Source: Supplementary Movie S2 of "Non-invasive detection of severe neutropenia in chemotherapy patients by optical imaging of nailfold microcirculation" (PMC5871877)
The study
The authors built a portable optical microscope and filmed blood flow through the skin, without labels or blood draws, in nailfold capillaries (ring finger) of patients having high-dose chemotherapy and autologous stem-cell transplant. Patients were filmed before chemotherapy (baseline, normal neutrophil counts) and again during severe neutropenia.

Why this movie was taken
It is a short example of the raw material the study works from, one capillary in one patient at baseline. Single grayscale panel, no dye. Illumination is deep blue (about 420 nm), which haemoglobin absorbs strongly: red cells look dark, and anything without haemoglobin lets light through. The dark loop is the capillary filled with red cells; it has an arterial and a venous limb, not labelled in the frames. Recorded at 60 frames per second, 16.7 ms exposure; 29 frames would be about 0.5 s if none were skipped (not stated). Contrast was adjusted. No scale bar or clock; the capillary is about 15 µm wide.

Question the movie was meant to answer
What can be seen inside a single capillary, from frame to frame, as blood flows through it?

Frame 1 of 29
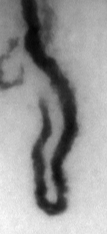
A nailfold capillary is a single hairpin of endothelium in a dermal papilla: blood climbs the arterial limb, rounds the tip and drains through the venous limb, exchanging gas and solutes on the way. Haemoglobin absorption is the contrast here, so the dark loop is the red-cell column itself; the endothelium and any plasma sleeve along it are transparent. A white cell carries no haemoglobin. In capillaries this narrow it can nearly fill the lumen, and red cells are known to queue behind it and thin out ahead, so a passing white cell should appear as a pale gap travelling with the flow; other nailfold work counts each such gap as a white-cell event (PMC7763965). At baseline such gaps are expected; the study asks whether they become rarer in neutropenia.

Right now the bend and the wide limb are filled with red cells, but in the thin limb the column breaks off partway back from the bend, in a pale, tapering end. Most of the time red cells fill this limb right up to where it meets the wide one, so roughly 30 µm of it is now cell-poor across the whole lumen. That is several neutrophil lengths, enough for a white cell with depleted plasma around it, or for plasma alone. The thin limb is likely arterial and the wider, darker one venous, though one frame cannot show flow direction. Beside the bend, the outer edge of the wide limb is notched and slightly paler, probably a small plasma pocket at the wall.

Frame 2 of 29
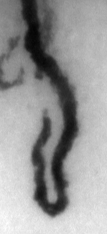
Red cells are moving down the thinner limb toward the bend, ahead of a long cell-poor gap. The rear of their column has retreated tipward and now ends abruptly with a narrow tail, while a new clump of red cells has emerged beside the wide limb, where the upstream part of the thin limb lies. Together these changes show the gap being carried along by flow, making the thin limb arterial.

The gap, roughly 35–40 µm, is several times longer than a neutrophil, so it cannot be one cell alone. A white cell just ahead of the new clump, with red-cell-depleted plasma in front of it, would explain it, but so would a plain plasma gap. The wide limb stays filled, but the small notches along its edges have shifted about 5 µm away from the bend, so red cells there are draining outward at roughly 0.3 mm/s. The wide limb is therefore venous, and slower because its lumen is larger.

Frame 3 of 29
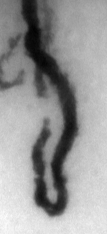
The gap is travelling toward the bend and shortening, because the red cells behind it are advancing faster than the column ahead. The upstream clump has lengthened into a strand extending from beside the wide limb and pointing at the thin limb's open end, confirming that both belong to one arterial limb. Its blunt front advanced nearly twice as far as the leading column's narrow tail. Scaled to the 15 µm width, the front covered roughly 19 µm, or about 1.1 mm/s.

The clear space is now very roughly 25 µm and could hold a white cell with plasma around it, or plasma alone. Shortening does not separate these. A white cell slower than the red cells would let those ahead pull away, but here the cells ahead are already slow because they lie where the lumen widens, so the gap would shorten whatever fills it. The following strand looks paler than the leading column, but this stretch of the limb is usually paler, probably because it lies deeper, so its red cells need not be sparse. The wide limb remains filled.

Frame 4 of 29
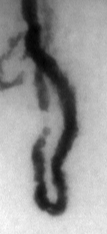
The gap keeps moving toward the bend and closing, as the red cells behind it again outrun those ahead. The upstream front advanced roughly 15 µm, about 0.9 mm/s and already a little slower than one frame ago, while the trailing end of the leading column moved about three-quarters as far. Roughly 20 µm of clear lumen remains.

The column's narrow tail has resolved into an almost separate, pale, rounded body about 9–10 µm across, probably one red cell or a few stragglers: fewer cells in the light path mean less haemoglobin to absorb it.

The upstream front spans the thin limb with a blunt end. A white cell just ahead would flatten it that way, but blunt fronts also form where red cells travel in file, and the end is no darker than the blood behind it. Faint lines cross the clear stretch, too weak to tell a cell's edge from the vessel wall. In a lumen this narrow a white cell should keep red cells from passing; where the limb widens they could slip by, so later closure there would not exclude one.

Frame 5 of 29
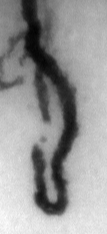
Flow keeps carrying the gap toward the bend while the whole arterial limb slows. The upstream front advanced about 12 µm, near 0.7 mm/s, and the rear of the leading column retreated almost as far, so the distance between the two columns hardly changed. The pale body has now separated fully and sits where that column ended a frame ago, so it is travelling down the lumen as a straggler. At roughly 9 µm it is probably a single red cell, its haemoglobin making it absorb; a neutrophil would not darken this way.

The upstream front has narrowed to about 8 µm, as the lumen is narrowest here. About 16–17 µm of clear lumen separates it from the straggler, slightly less than before. A transparent white cell could fit there, but no outline marks one, and plasma explains it equally well. The wide limb and bend remain filled with red cells.

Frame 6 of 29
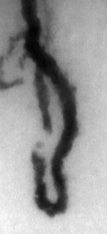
Blood in the arterial limb keeps slowing, behind and ahead of the gap alike. The upstream front advanced about 10 µm, near 0.6 mm/s, the rear of the leading column about 8–9 µm and the straggler about 7 µm. The column ahead occupies a part of the limb whose lumen broadens, so each cell there needs to move less far to carry the same flow.

The straggler roughly keeps pace with the leading column but has shifted toward the limb's outer side, following the curve of the lumen. It also looks fainter and less compact, as a red cell might if it tilted or left focus.

The clear lumen between front and straggler has shortened to roughly 14 µm, which approaches one white cell plus a little plasma. No cell outline is visible, so plasma remains equally plausible. Red cells still fill the bend and venous limb, where the edge pattern goes on drifting away from the bend.

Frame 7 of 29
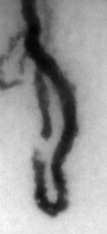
Blood in the arterial limb goes on slowing gradually, and the clear gap keeps about the same length. The upstream front advanced about 9 µm, near 0.55 mm/s, and the leading column roughly 6 µm. The straggler moved about 8 µm and now touches the column's outer rear edge as a faint cap, so it is rejoining the red cells ahead.

The upstream front has broadened from roughly 9 to 11 µm into a blunt end, as its red cells spread to fill the wider lumen they have reached; they are no darker than a frame ago, so this is not clear evidence of packing. Farther back, the column is dense. About 13–15 µm of clear lumen lies between front and straggler, close to one white cell's length. A white cell travelling just ahead of the front would fit, but no outline shows one and a plasma pocket moving at the same speed would look alike. The venous limb remains filled, and its edge pattern is also drifting more slowly, so flow is falling through the whole loop.

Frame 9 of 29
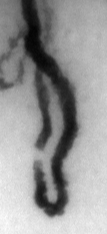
Flow through the arterial limb is still easing, and the gap now travels as a nearly fixed unit. The upstream front moved roughly 13 µm over two frames, about 0.4 mm/s, and the straggler kept close to it. About 12–14 µm of clear lumen remains, compatible with one white cell.

The stable length favours something occupying the space, but matched speeds would also preserve a plasma pocket. The tip of the upstream front is paler as it rounds the limb's curve. Behind it, however, the red cells form an unusually dense train: the narrow upstream stretch, roughly 50 µm of it, is darker than it usually is in this capillary, while the blood ahead of the gap is not. Crowding behind and not ahead is what red cells do behind a slower white cell, although blood entering in uneven batches could look similar.

The straggler now caps the leading column, which has thinned along its inner side, probably as red cells there moved on and left plasma. In the neighbouring vessel, a red-cell strand also retreats steadily, showing separate flow there.

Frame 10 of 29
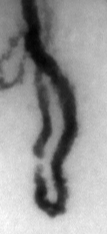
The gap is shortening again, because the upstream red cells are gaining on those ahead. Their front advanced roughly 9 µm, about 0.5 mm/s, while the straggler moved only about 5 µm. Clear lumen has fallen from about 12–14 to about 10 µm, still close to a neutrophil's length; the straggler's faint rear makes its exact end uncertain.

Shortening alone does not point to plasma. The lumen here is wider than upstream, about 13 µm against 8–9 µm, so the same clear volume occupies less length, and a white cell that no longer fills the lumen could let red cells come alongside. None is outlined.

The upstream front is again rounded and broad where it has passed the curve, as red cells spread into this wider lumen. The straggler is narrower and faint, joined to a leading column that now tapers along its inner side; red cells there are sparse, with clear lumen beside them. The bend and venous limb remain filled.

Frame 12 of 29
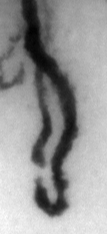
The gap is carried on through the wider part of the arterial limb at nearly constant length. Over two frames both the upstream front and the straggler moved roughly 10–11 µm, about 0.3 mm/s, and clear lumen stayed at about 10–12 µm, close to one white cell's length. The apparent slight lengthening is within the uncertainty set by the straggler's fading rear. A broad front of red cells follows, as behind a slow white cell, but no outline shows one and the front now ends obliquely.

Farther upstream the arterial column has become paler as the end of the dense red-cell train passes. Red-cell density there has returned to about its usual level, so the crowding belonged to the blood just behind the gap and travels with it. A denser stretch following a gap fits a white cell slowing the cells behind it, without proving it.

On the venous side, a notch in the outer edge deepens and has moved about 7–8 µm farther from the bend; it is probably a plasma pocket beside the red cells, draining with them.

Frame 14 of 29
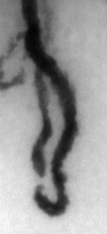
The gap is again travelling toward the bend almost as a unit, with both edges moving roughly 10–12 µm over two frames, about 0.3 mm/s. Clear lumen has shortened slightly, to about 9 µm, still compatible with one neutrophil.

The upstream front has drawn out from a broad, oblique end into a pointed tip on the inner side of the curve, probably because red cells there are drawn ahead as the lumen narrows again. The straggler now hooks inward over a clear pocket on the inner side, while the red cells ahead keep to the outer side. A white cell could lie there, but no outline shows one, and plasma left by uneven red-cell packing would look the same.

Farther back, the rear of the dense red-cell train has advanced along the arterial limb, still some 60 µm behind the front, so the train moves with the gap. In the venous limb, the outer notch has moved roughly 7 µm away from the bend, its slower travel fitting a wider lumen.

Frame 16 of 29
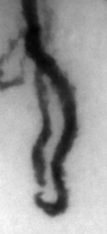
The arterial limb keeps carrying the gap into the start of the bend at about the same slow pace. The upstream front advanced roughly 10 µm over two frames and the straggler about 8 µm, near 0.3 mm/s. Only about 6–7 µm of clear lumen now separates them along the middle of the limb, tight for a neutrophil filling it.

The straggler has flattened into a thin arc across the limb. It curls over the clear pocket on the inner side of the curve, where the red cells ahead have thinned further. A roughly neutrophil-sized pocket with a curved rim could be a white cell, with red cells slipping past on its outer side. Without an outline of its own, plasma on the inside of the curve, bordered by a deformed red cell, fits equally well.

The upstream front has turned blunt again, so its pointed tip was brief. Farther back the dense train has passed on and blood of ordinary density follows. The venous notch is ragged but continuous, and has moved another 5–6 µm away from the bend.

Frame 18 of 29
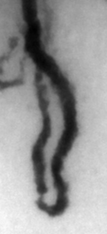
The upstream red cells have almost caught the straggler at the start of the bend, so the gap no longer spans the lumen cleanly. Their front advanced roughly 10 µm over two frames while the straggler moved only about 5 µm, and the clear lumen between them shrank from about 7 to 2–3 µm, with a faint bridge across it. Clear lumen remains on both sides of that bridge: a larger pocket along the inner side of the bend, roughly neutrophil-sized in area, and a smaller one against the outer wall.

A neutrophil plugging the whole lumen no longer fits. One lying along the inner side while red cells pass outside it does, and so does plasma left on the inside of the curve. The straggler's curl has flattened, so the curved rim was probably a deformed red cell and not a white cell's border.

Far upstream, a pale, incomplete break has appeared in the arterial column beside the venous limb, ahead of a compact, roughly 8 µm body, probably one or a few red cells. In the venous limb, the outer-edge notch is the one seen earlier, now another 6–7 µm farther from the bend and broader.

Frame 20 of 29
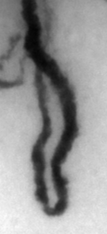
Upstream red cells have overtaken the gap along the inner side of the bend, so it no longer interrupts the column. Their front crept roughly 3–4 µm in the first step, then about 9 µm in the second, when venous blood also moved slightly farther, as the blunt end drew out into an oblique tip on the inner side. The clear lumen has not simply vanished. A pocket of about 7 µm remains against the outer wall, and a paler segment, roughly 10 µm long, lies at the tip of the loop; it still absorbs, so it is probably the straggler and a few sparse red cells.

This rules out a white cell filling the lumen here. It does not decide what the gap held upstream, because the bend is wider than the narrow arterial limb and a white cell pushed to one side, or overlain by red cells, could be passed.

Upstream, the arterial column is continuous and of about ordinary density, so the pale break was brief. The outer venous notch is another 6–7 µm from the bend, steadily draining as a cell-poor pocket.

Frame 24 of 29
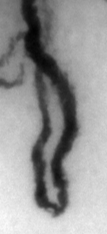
Red cells are now rounding the bend as a thin file along its inner side, linking the arterial column to cells entering the venous limb. The first frame of this interval repeats the one before, and blood then jumps about twice its usual step, so only the later steps give reliable speeds. The arterial front drew out and thickened into a strand, while the pale segment at the tip moved on toward the venous side.

On the outer side of the bend, the strand leaves a clear pocket roughly 9 by 4 µm, edged by a faint rim. It is not stationary: it has been carried about 12 µm round the outer wall with the flow since the red cells overtook the gap. It is probably a remnant of the gap, either plasma bordered by a deformed red cell or a white cell pushed against the wall.

Just inside the venous limb, an inner-edge indentation between two red-cell clumps moved about 5–6 µm away from the bend over the last two frames. The older outer notch, now shallower, moved about 15 µm over the interval, so both edges show the same venous drainage.

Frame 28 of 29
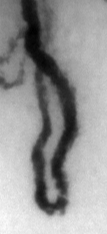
Red cells have filled the bend and are now pushing into the venous limb as a broad column. The thin file thickened over the first two steps, and its head became blunt. Meanwhile the sparse cells ahead drained away with a tapering rear, opening a narrow oblique slit of about 3 µm, probably because they left slightly faster than the new cells followed. The slit lies at the junction between the overtaking cells and the earlier ones, so it is probably part of what is left of the old gap. It is too thin for a rounded neutrophil and is most simply plasma.

The outer pocket has been carried another 9 µm or so round the wall toward the venous side and has shrunk to about half its area as haemoglobin-bearing cells darkened it. It moves at about the local flow speed, near 0.1 mm/s, so it is no longer-lived eddy fixed at the wall; plasma or a white cell partly overlain by red cells would both do this. The inner-edge step in the venous limb moved roughly 9 µm away from the bend over four frames, with the outer notch travelling still farther in the same direction.

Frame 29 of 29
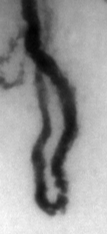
The arterial red cells keep following the earlier ones into the venous limb, with a narrow plasma gap still between them. The blunt head and the tapering rear ahead of it both moved only about 2 µm away from the bend, near 0.1 mm/s. The slit stayed about 2–3 µm wide and moved with its bordering cells, so it is a break in the red-cell column and not a fixed fold of the wall.

On the outer side of the bend, a pale-centred, haemoglobin-bearing body has advanced slightly, and the clear pocket has moved on about 2 µm and narrowed. The body is probably a tilted or face-on red cell, although a white cell overlain by red cells would look similar.

Across the movie, blood runs down the thin limb to the bend and out through the wide one, slowing as it goes. It carries a gap that shortens steadily in the arterial limb, is overtaken by red cells in the bend, and leaves small clear remnants that enter the venous side. A dense red-cell train follows the gap, which fits a white cell just ahead of it. No white cell was outlined, so plasma remains possible.

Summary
A nailfold capillary carries red cells along a narrow arterial limb, around a hairpin bend and out through a wider venous limb, while its thin wall allows exchange with the skin. Haemoglobin darkens the red-cell column; plasma and white cells are both clear.

The clip belongs to a full-minute, 60-frame-per-second film of the same capillary, and frame 21 repeats frame 20. From frame 1 the arterial column is interrupted by a cell-poor gap, about 35–40 µm long in frame 2. The red cells behind it slow smoothly, from about 1.1 mm/s (frame 3) to 0.55 (frame 7, 0.1 s) and 0.3 mm/s (frame 12, 0.18 s). A probable single red cell straggles inside the gap in frames 4–6. The clear space ahead of the following red cells shortens from about 14 µm (frames 6–7) to about 10–12 µm (frames 10–12), 6–7 µm (frame 16) and 2–3 µm (frame 18, 0.28 s). By frame 20 red cells have overtaken it along the inner side of the bend. Small clear remnants, an outer pocket and a 2–3 µm slit, are carried round the bend and toward or into the venous limb by frame 29 (0.47 s). The venous limb stays filled, with shallow cell-poor pockets draining along its edges.

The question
Largely answered. One capillary shows a travelling gap, advancing red-cell fronts, a probable single red cell, and changing red-cell density. Arterial direction is clear from frames 1–5. Edge notches move away from the bend in the venous limb throughout, by about 5 µm per frame at first and 2–3 µm later.

The authors present this gap as the passage of one event, and in the full-minute film all three raters marked it, among roughly 24–25 events each. Other nailfold work treats such gaps as white cells (PMC7763965). The movie agrees in part: the gap spans the narrow limb, approaches a neutrophil's length, and is followed by a denser-than-usual red-cell train. My rough estimate for a 10 µm lumen at 0.5 mm/s and a normal white count, about 10–24 white cells per minute, is of the same order as the events counted. A white cell is therefore the likelier reading. It is not proven: no outline was seen, the type of white cell cannot be told, and plasma could look alike. Overtaking at the bend excludes only a cell filling the lumen there.

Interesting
1. The front slowed from about 1.1 to 0.3 mm/s within 0.15 s. Venous blood slowed too, by about 40%, so flow fell through the whole loop; the widening arterial lumen, from about 8–9 to 13 µm, could account for much of the rest. The slowing is certain, its cause is not: the pulse, arteriolar tone or a white cell's resistance could do it. Speed at fixed sites could be compared with a pulse recording and with many gap passages.

2. Red cells were crowded behind the gap but not ahead of it, in a train some 55–75 µm long that travelled with it. Across the gaps in the full-minute film, blood 45–60 µm behind a gap is also darker than usual, while blood that far ahead is not. This fits red cells queuing behind a slower white cell, but uneven feeding from the arteriole is possible. I am confident of the crowding, less of the cause. Oblique phase imaging, or a white-cell label in an animal model, would identify the cell directly.

3. A clear pocket on the outer wall of the bend was carried round with the flow (frames 20–29), shrinking as it went. In the longer film, a few frames after this clip ends, a pale patch lies just past the bend in the venous limb, and may be the same pocket. It could be plasma or a white cell partly hidden by red cells. Confidence is low. Faster imaging with a plasma tracer in an animal model would separate the two.

